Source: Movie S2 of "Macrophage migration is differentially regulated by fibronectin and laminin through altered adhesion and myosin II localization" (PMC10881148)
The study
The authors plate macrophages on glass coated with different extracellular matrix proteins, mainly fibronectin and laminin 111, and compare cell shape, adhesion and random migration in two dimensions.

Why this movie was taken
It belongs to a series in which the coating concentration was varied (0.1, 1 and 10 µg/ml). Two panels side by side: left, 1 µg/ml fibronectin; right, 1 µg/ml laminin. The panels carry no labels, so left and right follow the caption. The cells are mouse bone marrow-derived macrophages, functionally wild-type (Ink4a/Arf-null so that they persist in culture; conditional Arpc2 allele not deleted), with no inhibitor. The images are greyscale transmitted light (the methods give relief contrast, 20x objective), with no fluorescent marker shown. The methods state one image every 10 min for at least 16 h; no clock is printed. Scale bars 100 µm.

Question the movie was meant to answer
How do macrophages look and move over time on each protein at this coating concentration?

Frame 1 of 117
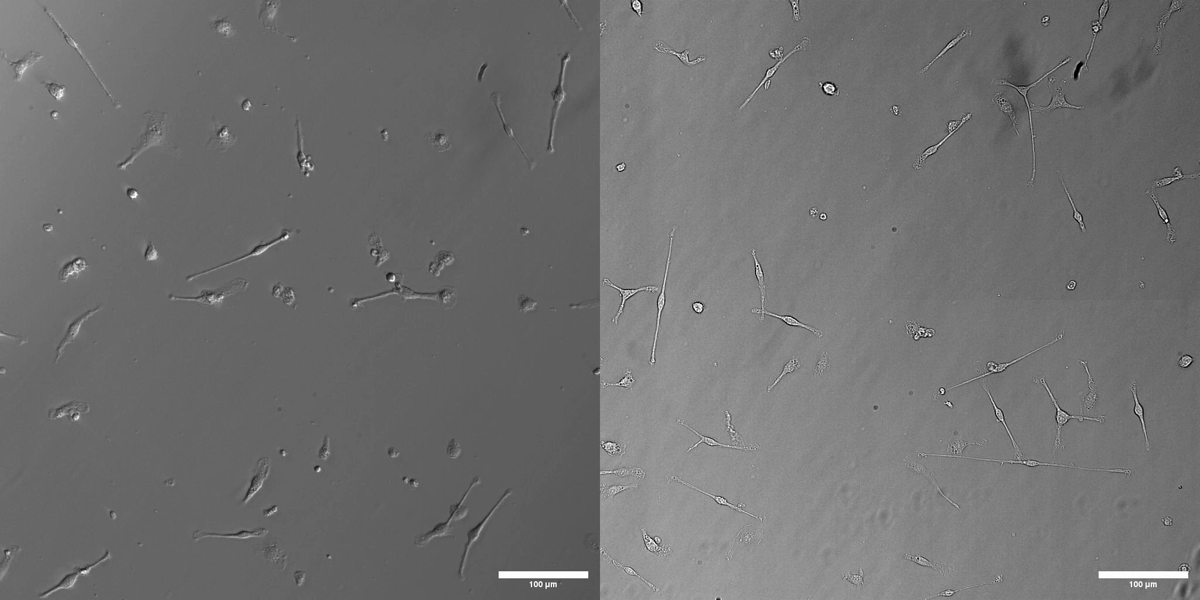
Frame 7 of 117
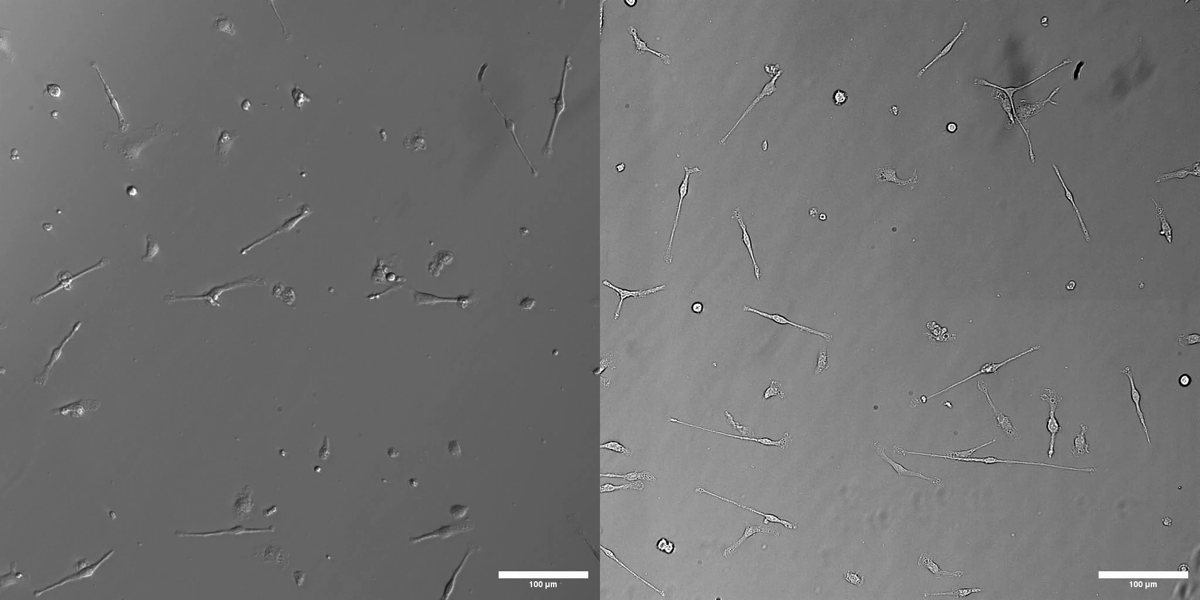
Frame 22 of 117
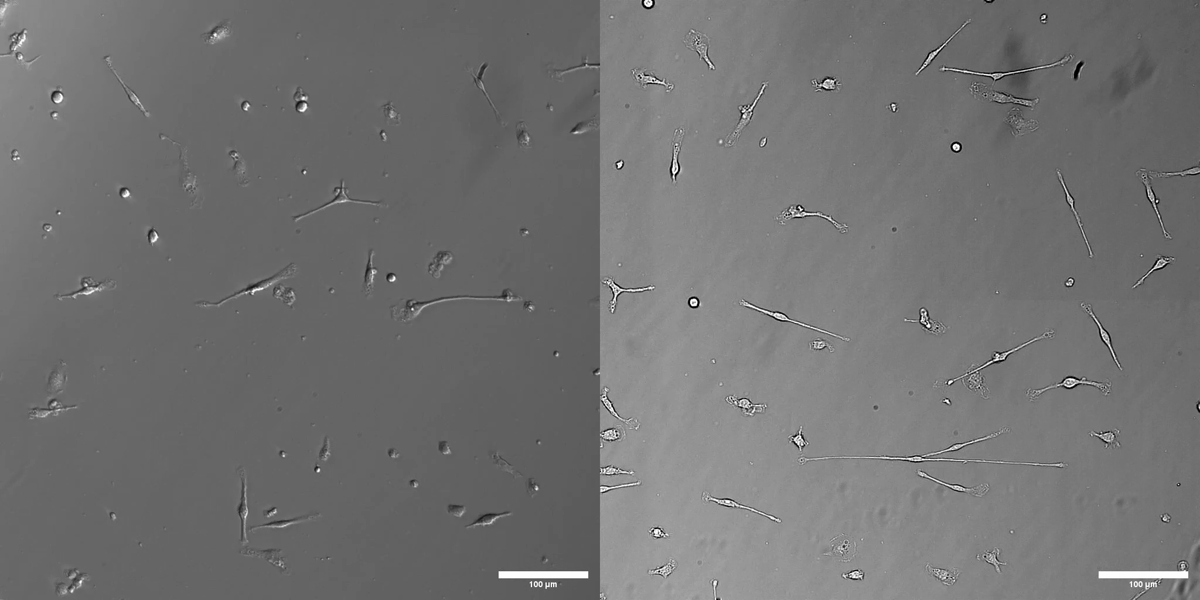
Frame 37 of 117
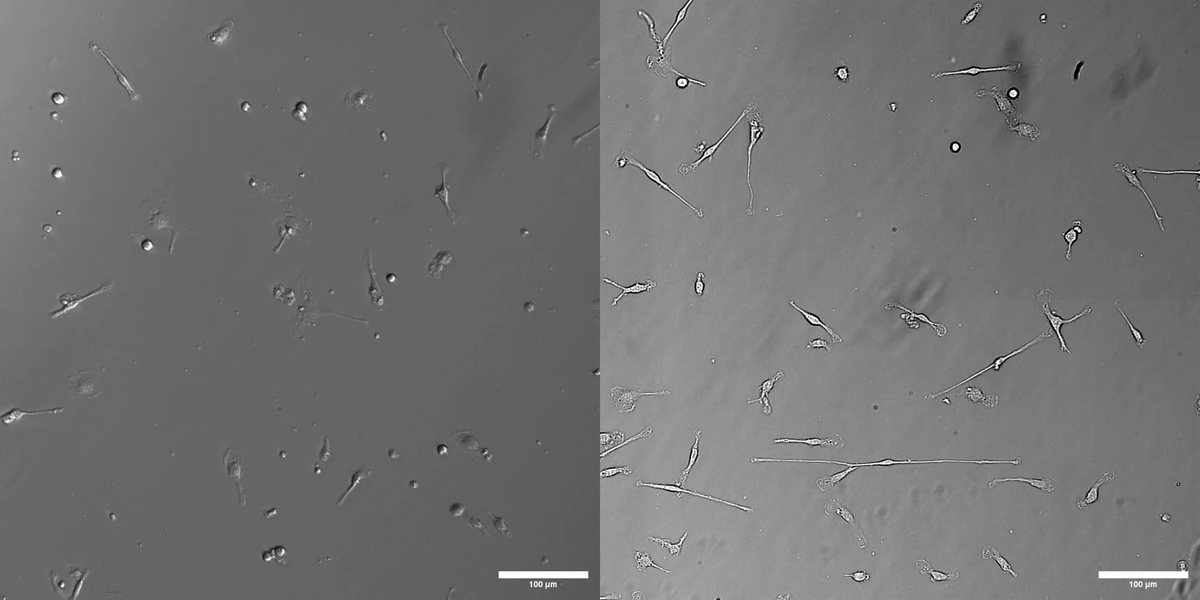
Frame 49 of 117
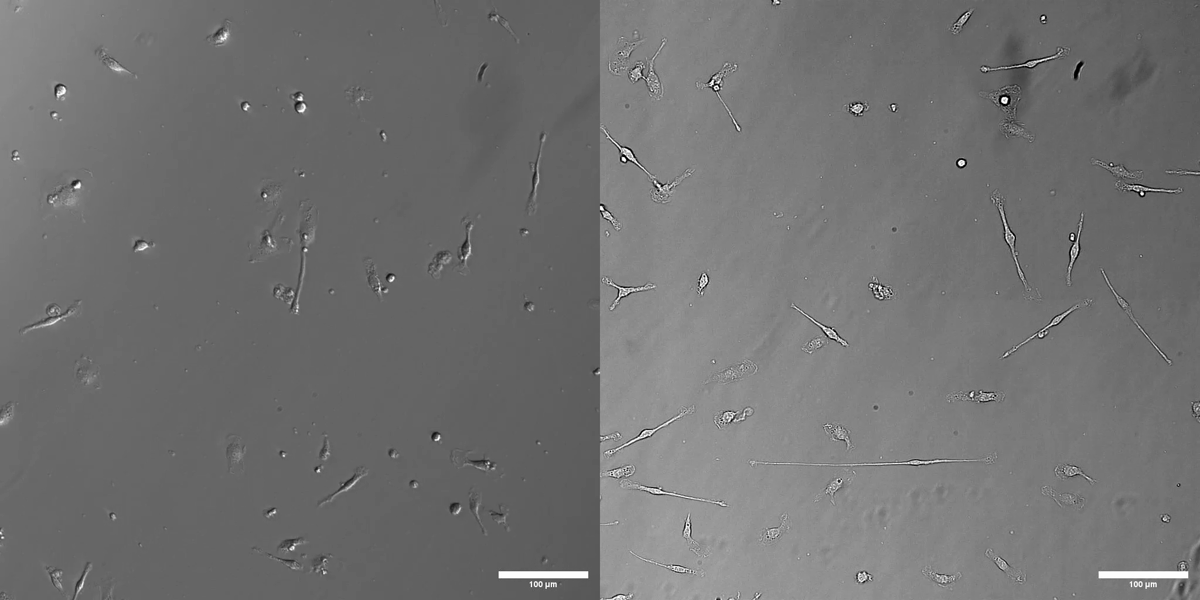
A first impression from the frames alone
One laminin macrophage shuttles along a single line for the whole recording. Seen: the cell's body moves roughly 160 µm one way by frame 37 and back past its start by about frame 85, always on nearly the same axis. Its tips hold, slip and hold again. Most neighbours turn onto new axes when one end wins, so this near one-dimensional confinement is unusual for 'random' 2D migration. Inference: persistent tip adhesions may fix the axis, or the cell may be retracing a track of its own deposited matrix or a groove in the coating. The cause is not visible.

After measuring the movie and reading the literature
Very long macrophage shuttles, then turns off line
One extremely stretched macrophage on laminin slid back and forth along nearly the same line for about two thirds of the recording and then bent off it, which fits a taut cell held at its two ends and needs no hidden track.

First the limits. This is one cell, with one neighbour measured by hand and a third judged by eye. Nothing here tests the cause: no tip was cut, and no matrix or adhesion was imaged. The one population test I could run, whether longer cells hold their axis better, did not support it: median 2 h turning on this laminin panel was 7.1°, 13.6°, 25.6° and 8.2° from the shortest to the longest class, and the longest class is mostly this cell. The masks merge touching cells and misread the target itself, so the test is weak both ways.

What is seen. On 1 µg/ml laminin a thread-like macrophage, usually 230-330 µm long, carries its body about 160 µm left by frame 37 and then about 210 µm right by frame 87, while its ends hold, slip and hold. The stage is steady; eight repeated or nearly repeated frames leave about 18 h.

The single line does not last. The axis drifts from +5° to about 0° and stays there to frame 73. From about frame 77 the right end takes a new heading; the body is 31 µm off the starting axis by frame 97, nearly three body widths, and the final angle is -15.5°.

It is also not unique. A shorter neighbour shifts its body by about 157 µm while its axis turns 14° over frames 1-53.

What may hold the axis. Twice a neighbour bends the process by more than 10 µm (frames 60-62 and 67), and both times it is near straight again within three frames. A process in a groove or fixed along a track should not do that; one anchored at its tips should. That is my preferred reading, about 75%, and it is inference.

A self-laid path is possible. The right tip re-extended within about 5 µm of where it had been. A straight process would do so too, and further out it left the older path by 15-27 µm; the left tip never went back.

The paper uses this movie for speed and persistence, and describes stretching and rear release on laminin. I found no fixed-axis shuttle in the parts opened; Figures 1 and 4-8 were not viewed. The nearest known work shows reversals, stick-slip and footprint memory on printed lanes and competing ends on post arrays. What remains is a single example without a lane. Hand tracing of all cells over 150 µm in several fields, with staining of the vacated path, would settle whether it is more.

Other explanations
(a) Retracing a self-laid track: about 10% as a contributor. For: the right tip retreats to x=971 and re-extends to about 1065 with y 461-464 against the earlier 460-467, within about 5 µm. Against: a straight extension along the cell axis predicts the same; where the older path went on (x=1080-1090, y 468-470) the tip was at y 455 and 445, 15-27 µm away; the left tip never re-entered the stretch it gave up. Only one re-extension, so not separable. No matrix stain.
(b) Groove or streak in the coating: about 3%. Against: the axis turns about 20° and bends; neighbours cross without following it; the neighbour's shuttle axis differs. Surface not imaged.
(c) Contacts with neighbours hold the axis: about 7%. For: contacts in frames 7-40, 54-67 and 95-109. Against: the line also holds at frames 44-47 with no visible contact, and contacts bend it rather than fix it.
(d) Two cells end to end or an identity swap: about 5%. For: a second swelling lies on the tail from about frame 90, and there is no nuclear label. Against: one body is followed from frame to frame up to then.
(e) Drift or splicing: excluded; repeated frames only lengthen the count.

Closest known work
Nearest, opened in passages: PMC8257581, single MDCK cells on printed fibronectin lines oscillate and leave fibronectin and laminin footprints that steer their later path. Same: reversal and revisiting. Differs: epithelial cells, imposed lines, many cycles, tested footprints.
PMC11062138 (opened, passages; review): cells with two protrusions on 1D lanes show spread, moving and oscillating states, clutch stick-slip and spontaneous reversals. Same: hold, slip, reversal. Differs: the lane imposes the axis.
PMC5436877 (opened, passages): melanoma cells on post arrays with two lamellipodia oscillating out of phase. Differs: topography sets the axis.
PMC10881148 (source, opened): elongation and rear release on laminin. Differs: no long single-cell reversal on one axis in the parts read.
PMC12264731: search abstract only, not opened.
Left as new: one macrophage, and less fully one neighbour, doing this for hours on an unpatterned coating. No new mechanism.

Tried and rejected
Automatic axis-against-length test in four panels: did not show steadier axes for longer cells (laminin 1 µg/ml, 2 h: 7.1°, 13.6°, 25.6°, 8.2° from short to long; long cells 22.4° on fibronectin 1 µg/ml, 15.8° on fibronectin 10, 11.5° on laminin 10). A stricter chain version also failed its positive control: it gave the target a 98° range where the hand trace gives about 20°, because touching cells merge. So neither is used as evidence for or against uniqueness.
Fixed-band kymograph: shows tip holds and body travel but is cluttered by crossing cells. The automatic body pick jumped at frames 10 and 103, and the frame-4 trace strayed onto a neighbour (false 13 µm); not used. Drift and splicing rejected. My earlier draft listed the repeated frames one too low and called frames 70-77 contact-free; both are corrected here.

